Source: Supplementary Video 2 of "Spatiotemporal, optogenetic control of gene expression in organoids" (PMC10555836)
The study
The authors build light-switchable gene systems and test whether light can set where and when a chosen gene is expressed in human cultured cells and stem-cell-derived neural organoids. Here the gene is the signalling molecule Sonic Hedgehog (SHH).

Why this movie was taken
It documents the local laser stimulation step. Four embryoid bodies from human induced pluripotent stem cells, given doxycycline, sit in gel in one dish so that a single square region covers a limited part of each. The cells carry a blue-light-activated split Cre and a cassette in which Cre removes RFP and permits NeonGreen-tagged SHH expression; the GFP channel reads NeonGreen. Left: RFP, whole field. Middle: GFP, whole field, with the stimulated square outlined; both are end-of-induction stills. Right: that square enlarged, GFP channel over time. Grey scale is inverted: darker means more signal. A 488 nm laser scanned the square for about 10 s every 30 s overnight (roughly 18 h). The interval between movie frames is not stated. Scale bar 100 µm (left panel).

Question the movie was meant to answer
Does the GFP-channel signal in the stimulated region change during illumination, and if so when and where?

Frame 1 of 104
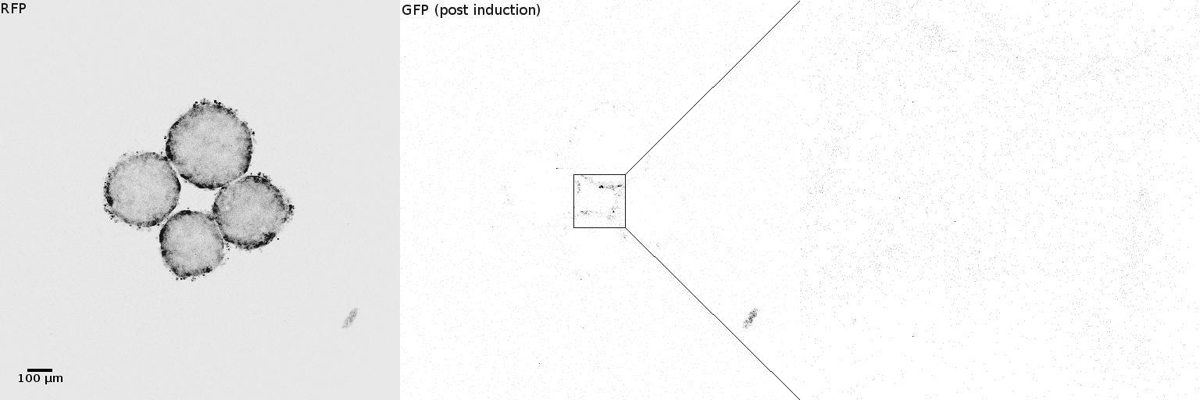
Four embryoid bodies, balls of human pluripotent stem cells roughly 300-375 µm across, touch around a small gap, and the stimulated square spans that gap and catches only the inward-facing edge of each. Their cells carry a two-step switch. Doxycycline probably supplies the split Cre, and blue light brings its halves together. The rejoined enzyme then cuts out the RFP segment, a permanent DNA change that lets the cell express NeonGreen with SHH. In a closely similar published cassette the two are separated by a T2A peptide (PMC8604999); if that holds here, NeonGreen marks producing cells rather than SHH itself. Because recombination must be followed by transcription, translation and fluorophore maturation, signal should lag the first light pulses, probably by hours. The experiment tests whether illuminated cells make this switch, setting up a local source of a morphogen that patterns neural tissue.

At the start, the cells in the square are effectively off: the enlarged GFP view holds only faint, scattered speckle with no cell-shaped signal. Any dark-state leak of Cre is therefore below detection here, and the slight texture, a little denser along some tissue edges, is probably noise and autofluorescence. The RFP still, taken at the end, shows the cassette still expressed across all four bodies, with stronger signal at their rims, where light reaches and escapes most easily or where dying cells may collect. The dark spots inside the square in the whole-field GFP still likewise belong to the end of induction.

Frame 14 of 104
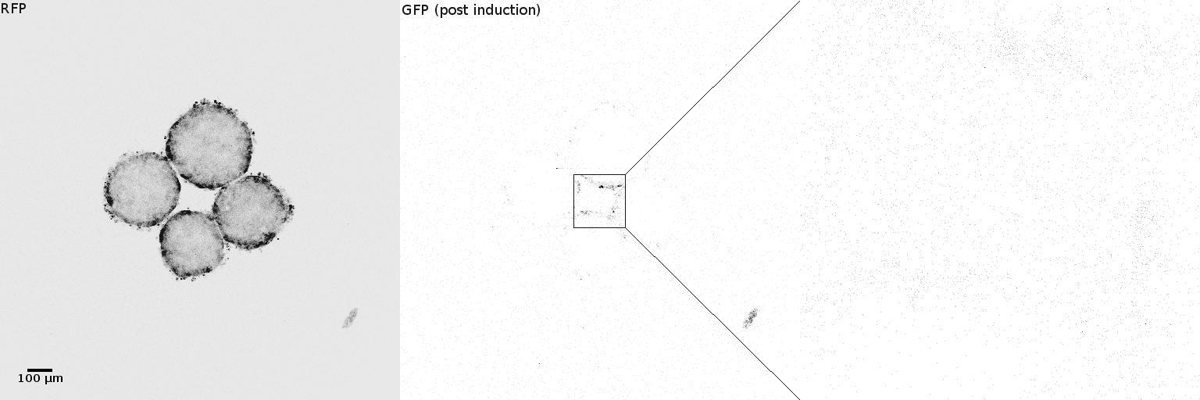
The illuminated cells have not yet made detectable NeonGreen-SHH: no cell-shaped signal has appeared in the square. If the frames cover the roughly 18 h evenly, this is only about two hours in. Any Cre that light has already reassembled could have begun cutting the cassette, but recombination itself is silent here. A cell becomes visible only once enough tagged protein has been made, folded and matured, so this silence cannot distinguish cells that have not recombined from cells that have but are still in the lag.

The faint speckle is slightly denser over the edges of the largest body and one neighbour than over the gap. The patch in the neighbour was there almost from the start and barely strengthens, so it is probably tissue autofluorescence rather than early reporter. The haze over the largest body looks marginally denser now, but the change is close to the flicker between frames and is not yet evidence of induction.

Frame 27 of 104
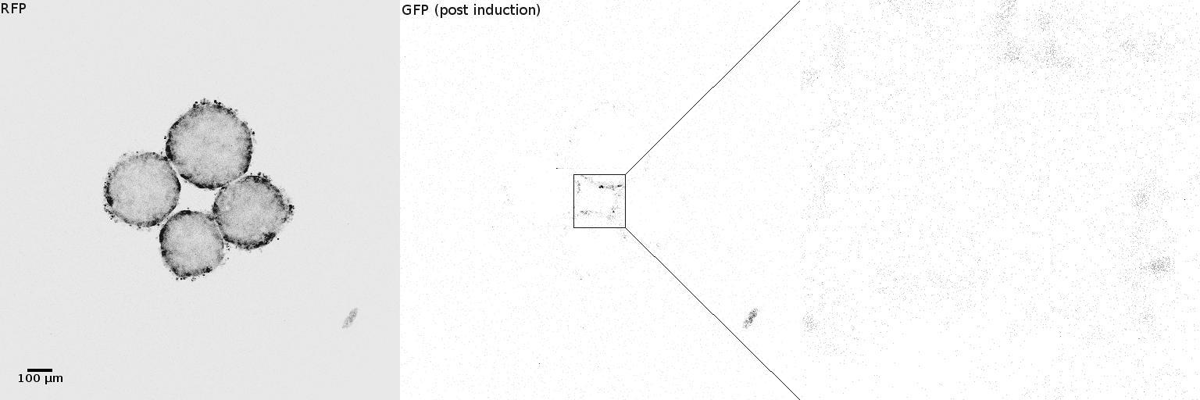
The first illuminated cells are probably switching on NeonGreen-SHH. Faint patches about 15 µm across, roughly cell-sized, have condensed out of the haze at the edge of the largest body and in the neighbour to its right, and weaker ones are appearing in the left-hand body and near the lower left of the square. They emerge from about frame 18 to 21, hold their places and slowly darken, unlike noise, while the gap stays clear. With even spacing over 18 h, that is roughly three to four hours in, a plausible lag for recombination, expression and maturation.

Since the neighbour's patch now strengthens into discrete spots, my autofluorescence reading no longer explains all of it. Light-stressed or dying cells could still contribute.

Only a few cells lead, although the laser scans the whole square. They may have more split Cre or an earlier recombination event, or simply lie better in focus.

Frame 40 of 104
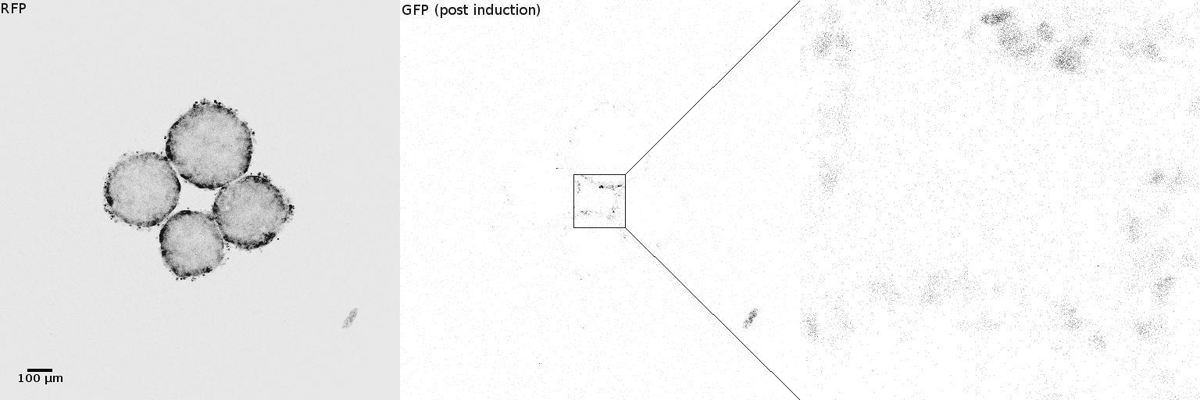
Cells in all four embryoid bodies are now probably making NeonGreen-SHH, so the switch is no longer confined to a few leaders. Cell-sized patches multiply along the largest body's edge and become the strongest signal. From about frames 31 to 33, others emerge down the left body's edge, and a band along the lower body, until now no stronger than background tissue fluorescence, strengthens, while the cell-free gap stays blank. The staggered appearance fits each cell recombining independently, then accumulating protein from its permanently edited cassette. The end-point still shows little signal in the unlit parts of these bodies, which supports dependence on light, although light-induced stress fluorescence remains possible.

Not every patch builds steadily, which qualifies my earlier remark that they hold their places and darken. The right-hand body's early spot stops strengthening after about frame 33, and one on the lower body's shoulder, facing the right-hand body, peaks at frame 38, then weakens by more than half by frame 40. Since recombination cannot reverse, such cells may be leaving focus, bleaching or dying.

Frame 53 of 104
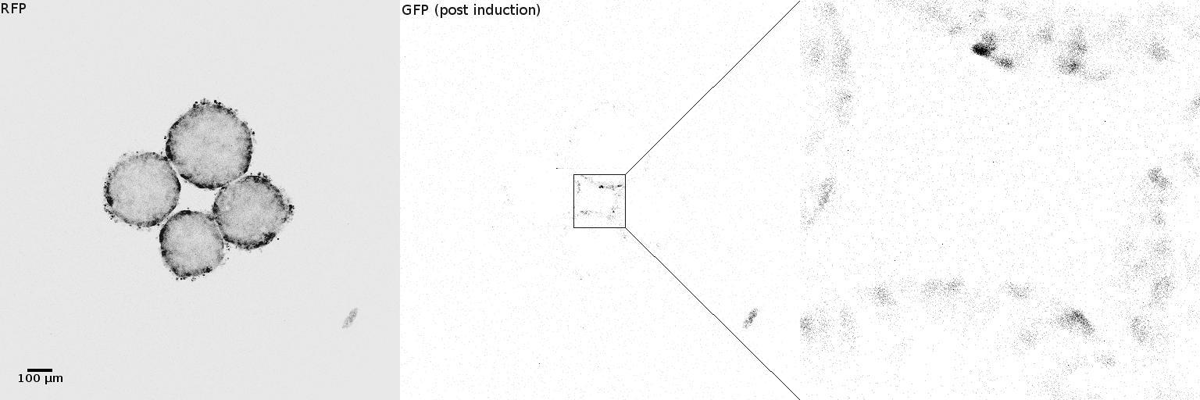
Illuminated cells in all four embryoid bodies keep building up NeonGreen-SHH, as expected if each recombined cell goes on expressing its edited cassette. The lower body's diffuse band resolves into separate cell-sized spots by about frame 49. The right-hand body gains a column of spots along its edge, while the patch halfway down the left body sharpens. The cell on the lower body's shoulder that had dimmed at frame 40 is as strong as before by frame 42 and stays so, which argues against its death and for movement through focus. The cell-free gap stays blank, so the signal still follows tissue within the square.

The leading cells change shape and intensity faster than gene expression alone would explain. At the largest body's edge, broad patches become compact spots by frame 47. One roughly 8 µm spot peaks near frame 49 and fades by frame 53, while its neighbour stays strong. Rounding concentrates protein into a smaller profile, so these cells may be dividing, dying or moving through focus. A nearby patch becomes two adjacent spots by frame 47, suggestive of division, but nuclei are not visible to confirm it. Peak intensity is therefore a poor measure of SHH output; the spreading number of positive cells is stronger evidence of induction.

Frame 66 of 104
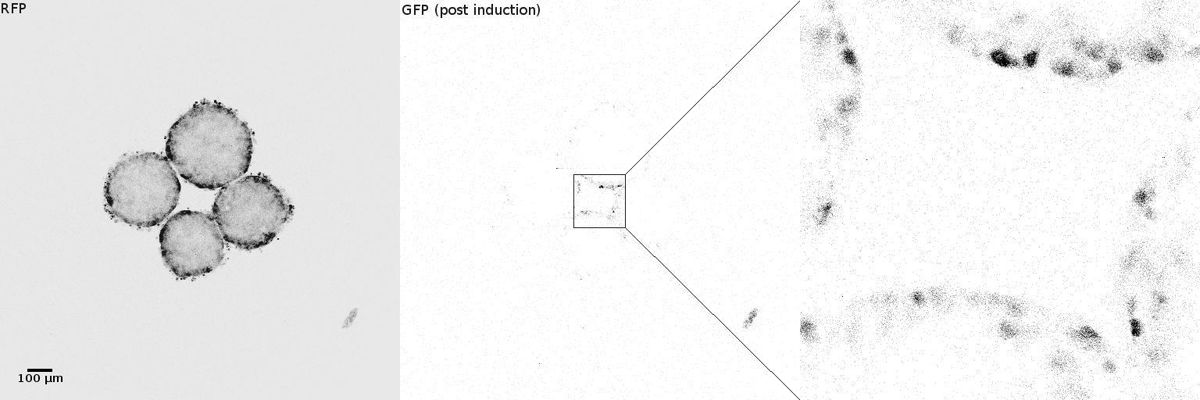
The illuminated cells of all four embryoid bodies go on accumulating NeonGreen-SHH, and the induced population now outlines the tissue facing the gap. More spots darken along the largest body's edge, while the left body's surface produces a thin streak by frame 62 that becomes compact by frame 66, as if a flattened surface cell rounded up. Near the lower body, the right-hand body gains a compact spot at frame 57 that stays strong, so new cells are probably still crossing the detection threshold.

Beside the strongest cell at the largest body's edge, a neighbour brightens until about frame 60, nearly vanishes at frames 63 to 64 and is strong again at frame 66. If it is the same cell, neither death nor bleaching explains that recovery, and new synthesis is unlikely to be so fast; movement through focus fits better.

The gap stays clear, so detectable NeonGreen remains with cells. That would mean SHH also stays there only if the two remain attached. Lipid-modified SHH is known to associate with membranes, but a tag split from SHH would stay in the cell regardless, and dilute secreted protein could escape detection.

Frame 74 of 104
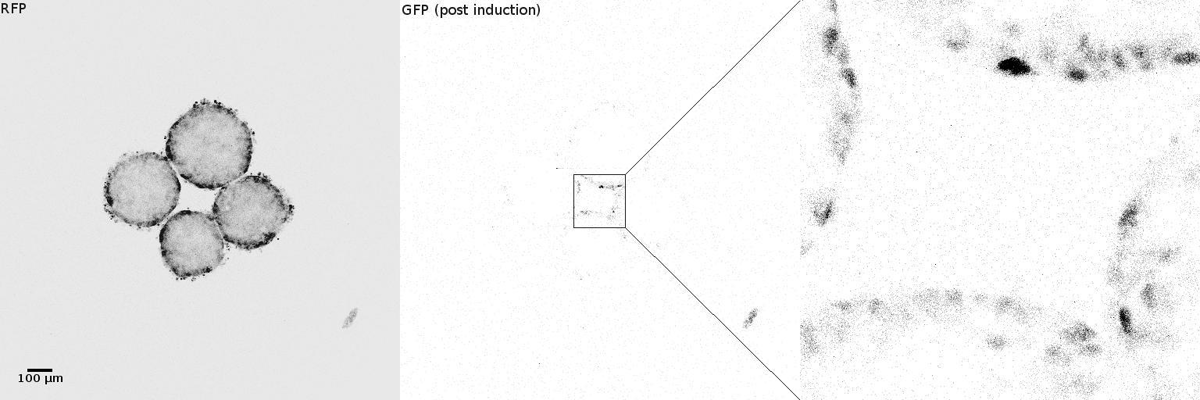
Cells at the gap-facing edges keep their NeonGreen-SHH while the tissue carrying it rearranges. Induction now shows more as a filling-in of positive cells than as new territory. Along the largest body's edge, separate patches form a near-continuous row, and signal in the left body extends further along its surface. The lower body's band stays weak, and one spot in it fades.

The two strongest cells in the largest body are still distinct at frame 70, touch at 71, appear as one compact spot at 72 to 73 and form one broader patch at 74. Overlap in depth, with one cell briefly leaving focus, is the likeliest reading, supporting the movement I proposed earlier. Fusion or engulfment would need membrane markers to test.

Two positive spots in the right-hand body shift toward the gap together by roughly 5-8 µm, the upper one also sliding along the edge. This suggests that growth, settling or drift moves the body itself. The gap still shows no detectable NeonGreen.

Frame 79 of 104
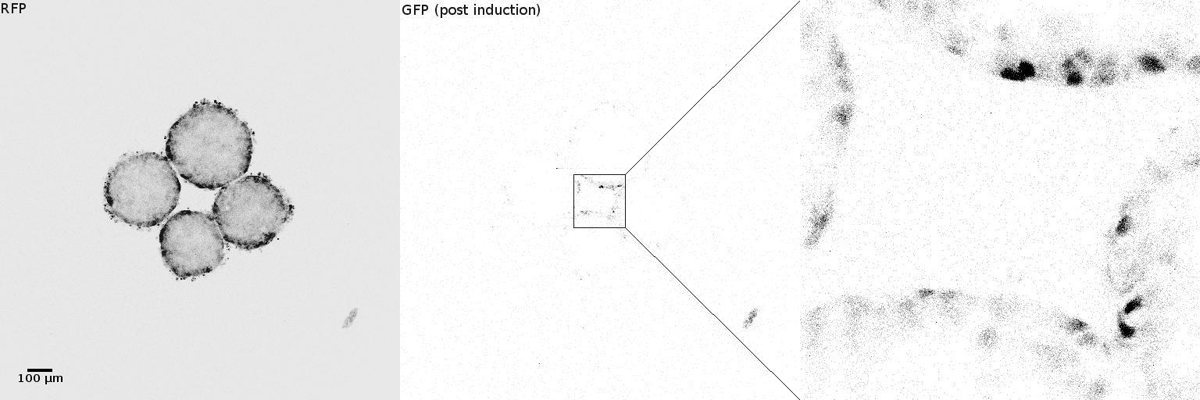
Induced cells keep their NeonGreen-SHH, but over this interval they mostly reshape and reshuffle rather than add new territory. The two strongest cells in the largest body, one broad patch at frame 74, show two lobes at frame 76, lie side by side as flattened profiles at 77, and are still distinct but touching at 79. Lasting fusion or engulfment is therefore unlikely; overlap remains the better reading, although division of one cell while the other is out of focus is possible.

Beside them, diffuse signal surrounds paler centres at frames 76 to 77, then includes a compact spot by 79. The pale centres are probably unlabelled cells enclosed by positive ones; nuclei would be expected to look pale only if NeonGreen stays attached to SHH in the secretory pathway.

Where the right-hand body meets the lower one, the bright spot fades by frame 76 and returns at 77, and by 79 it lies beside a second curved profile. A separate, weaker positive cell was already visible just deeper in the tissue from frame 74, so this pair is more likely two neighbours drawing together or bending around others than one cell dividing. The gap remains clear.

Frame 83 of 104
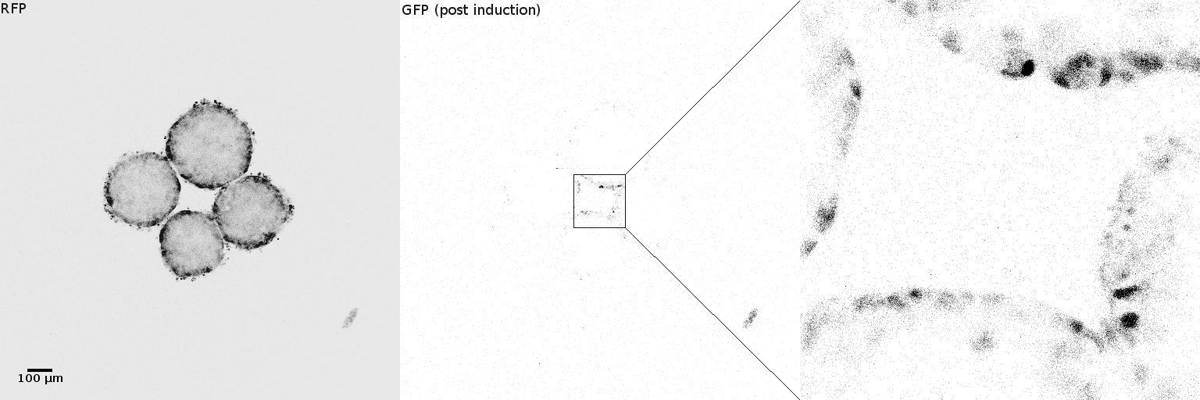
The induced population persists, but individual NeonGreen-SHH cells change abruptly at the tissue surface. In the largest body, the two strongest cells are distinct, though touching, again by frame 82, further evidence against fusion. By 83 one remains compact and intense, while the other's place holds only a faint crescent. So abrupt a loss fits movement out of focus or collapse of a dying cell better than gradual protein decay; whether it returns would help distinguish these.

Beside them, the positive cells merge into a broader patch that still has paler centres. The right-hand body's mid-edge spot weakens from frame 80, and by 82 puncta roughly 4 µm across lie in its place. They could be apoptotic fragments or NeonGreen-filled vesicles, and long blue-light exposure makes death plausible, though no death marker tests it.

Near the lower body, the two curved profiles become two well-separated spots by 82, consistent with two cells. The lower body's band sharpens into a row of cells only at frame 83, too suddenly to credit to new synthesis alone. The gap stays clear.

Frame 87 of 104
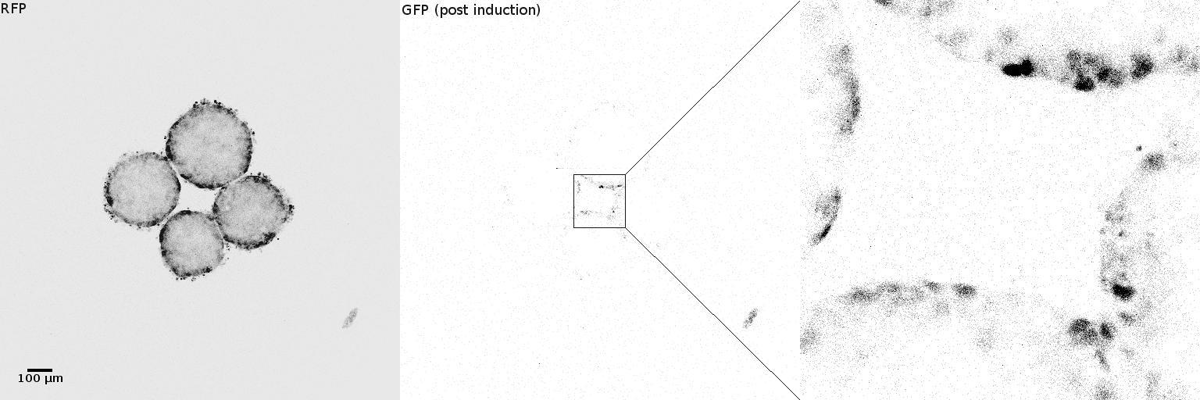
The induced cells keep their NeonGreen-SHH, and a signal lost earlier comes back. In the largest body, the strongest cell's partner, only a faint crescent at frame 83, is intense again by 84. The two stand apart at 85 to 86 and touch again at 87. The return argues against the cell death I considered and favours movement through focus, although division of the remaining cell is possible. Their neighbours resolve from a broad patch into several separate cells, probably through rearrangement in depth.

In the lower body, the row of positive cells persists and its signal rises by about 70%, so its sudden sharpening was not a one-frame fluctuation. Continued expression and cells rising into focus could both contribute. In the left body, paired spots give way to a curved, flattened profile by 86 to 87, as if cells spread along the surface.

A roughly 3 µm punctum appears just off the right-hand body at frame 85 and stays nearby to 87. It could be a shed fragment, a vesicle or a protrusion tip. The rest of the gap shows no detectable NeonGreen.

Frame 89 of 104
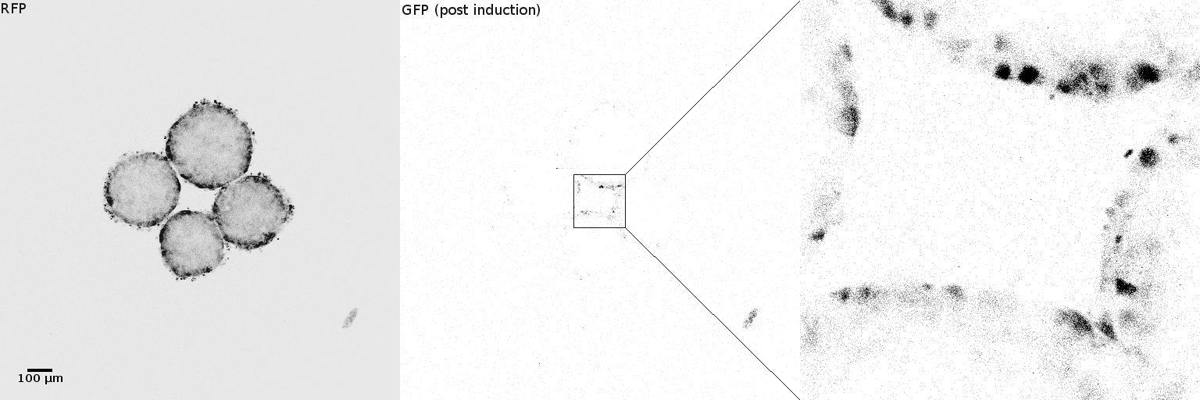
The NeonGreen-SHH cells keep their signal while a new row of positive cells comes into view on the largest body's flank toward the left body. It brightens sharply at frames 88 to 89, roughly 20 minutes if the frames are evenly spaced, where the tissue enters the square. That is too fast for new synthesis alone, so cells have probably moved into the square or into focus.

Elsewhere in the largest body, the strongest pair stays in contact through frame 88, then separates into two round cells by 89. Because both were visible before they parted, this is not a new division. Their neighbours blur into a ring around a paler centre at 88, then re-form as an irregular cluster, consistent with crowded cells shifting in depth.

On the right-hand body, a diffuse cell becomes oval, then round and intense, about 10 µm across. It is probably rounding for mitosis or beginning to die, although coming into focus could look similar. The punctum beside it persists, growing into a short two-part body by 89. That favours a fragment or protrusion tip over a small vesicle, without proving death.

In the left body, the lower curved profile breaks up by 88, leaving a compact spot at 89. Most of the gap remains clear.

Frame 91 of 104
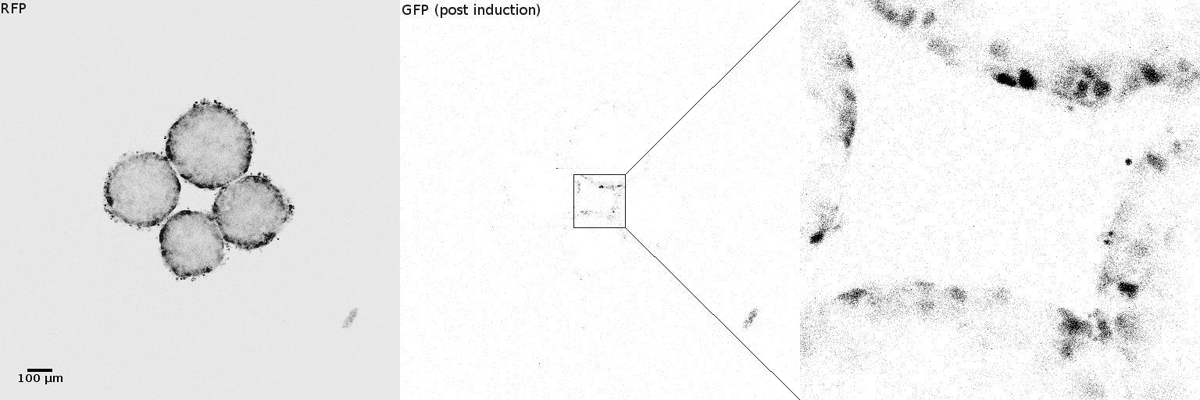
The NeonGreen-SHH cells keep remodelling at the tissue surface, and the row newly visible on the largest body's flank persists. On the right-hand body, the cell that had become round and intense spreads into a weaker dome at frame 90 and a tilted oval at 91. It yields neither two clear daughters nor a cluster of fragments, so mitosis or death, which I favoured at frame 89, now looks less likely than a reversible shape change or a brief passage through focus.

The two-part body beside it condenses into one round punctum about 3 µm across by frame 90, and stays clear of the cell as that cell changes shape. This favours a shed fragment or large vesicle over a protrusion tip, although a thin tether could go undetected. Further down that edge, one punctum gives way to two by 91, from splitting or movement through focus.

In the largest body, the strongest pair elongates and touches again, while two compact cells emerge within the neighbouring diffuse cluster. Apart from that punctum, the gap remains essentially clear.

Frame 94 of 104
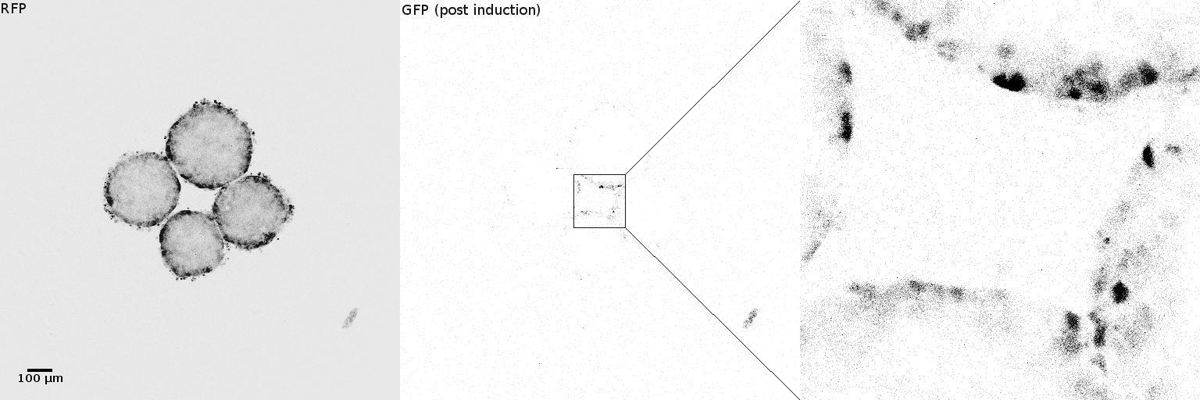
The NeonGreen-SHH cells keep changing shape and brightness while the labelled area creeps up by about 8%. On the right-hand body, the cell that had dimmed and spread turns intense again at frame 92, rounds up by 93 and narrows to a lens about 7 by 12 µm at 94, shifting a few micrometres toward the gap. This repeated cycle supports a living cell moving or deforming through the focal plane.

Its neighbouring punctum persists to frame 92 and is gone by 93. It may have left focus, drifted away or been taken up by the cell, but no contact is visible. Further down that edge, two puncta become one by 94, so movement through focus now seems likelier than splitting for the earlier pair.

In the left body, the lower cell fades from intense at 92 to a faint streak at 94, too fast for ordinary protein turnover. The lower body's spots blur together, but the row as a whole keeps its signal, while the largest body's strongest pair parts and touches again.

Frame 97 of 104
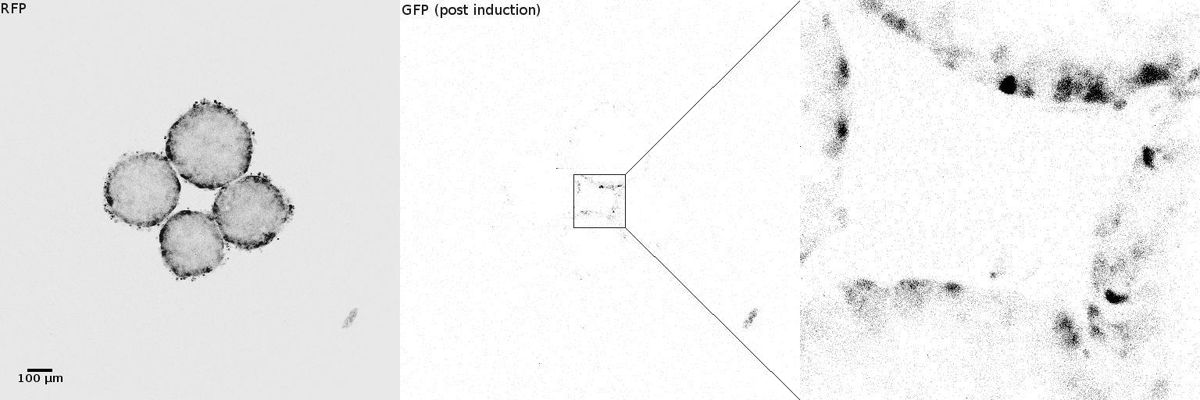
The NeonGreen-SHH cells keep deforming at the tissue surface, and the induced territory stays level. In the right-hand body, the intense lens-shaped cell next to the gap keeps nearly the same outline through frame 97, so its earlier cycling has paused. Near the lower body, another intense cell lengthens from a compact spot into a bar about 14 µm long at frame 96, then a cup by 97. That is probably bending or flattening around a neighbour, or cytoplasm pressed around a nucleus.

The two positive cells beside it give way to several smaller spots at frames 95 to 96, then weaker patches. Fragmentation in death is possible, but so is rearrangement in depth.

In the largest body, the strongest pair overlaps at 96, leaving one intense round cell and a weak partner at 97, much like its earlier reversible losses. A small punctum lies just off the lower body at 96 to 97, perhaps shed material. The rest of the gap stays clear.

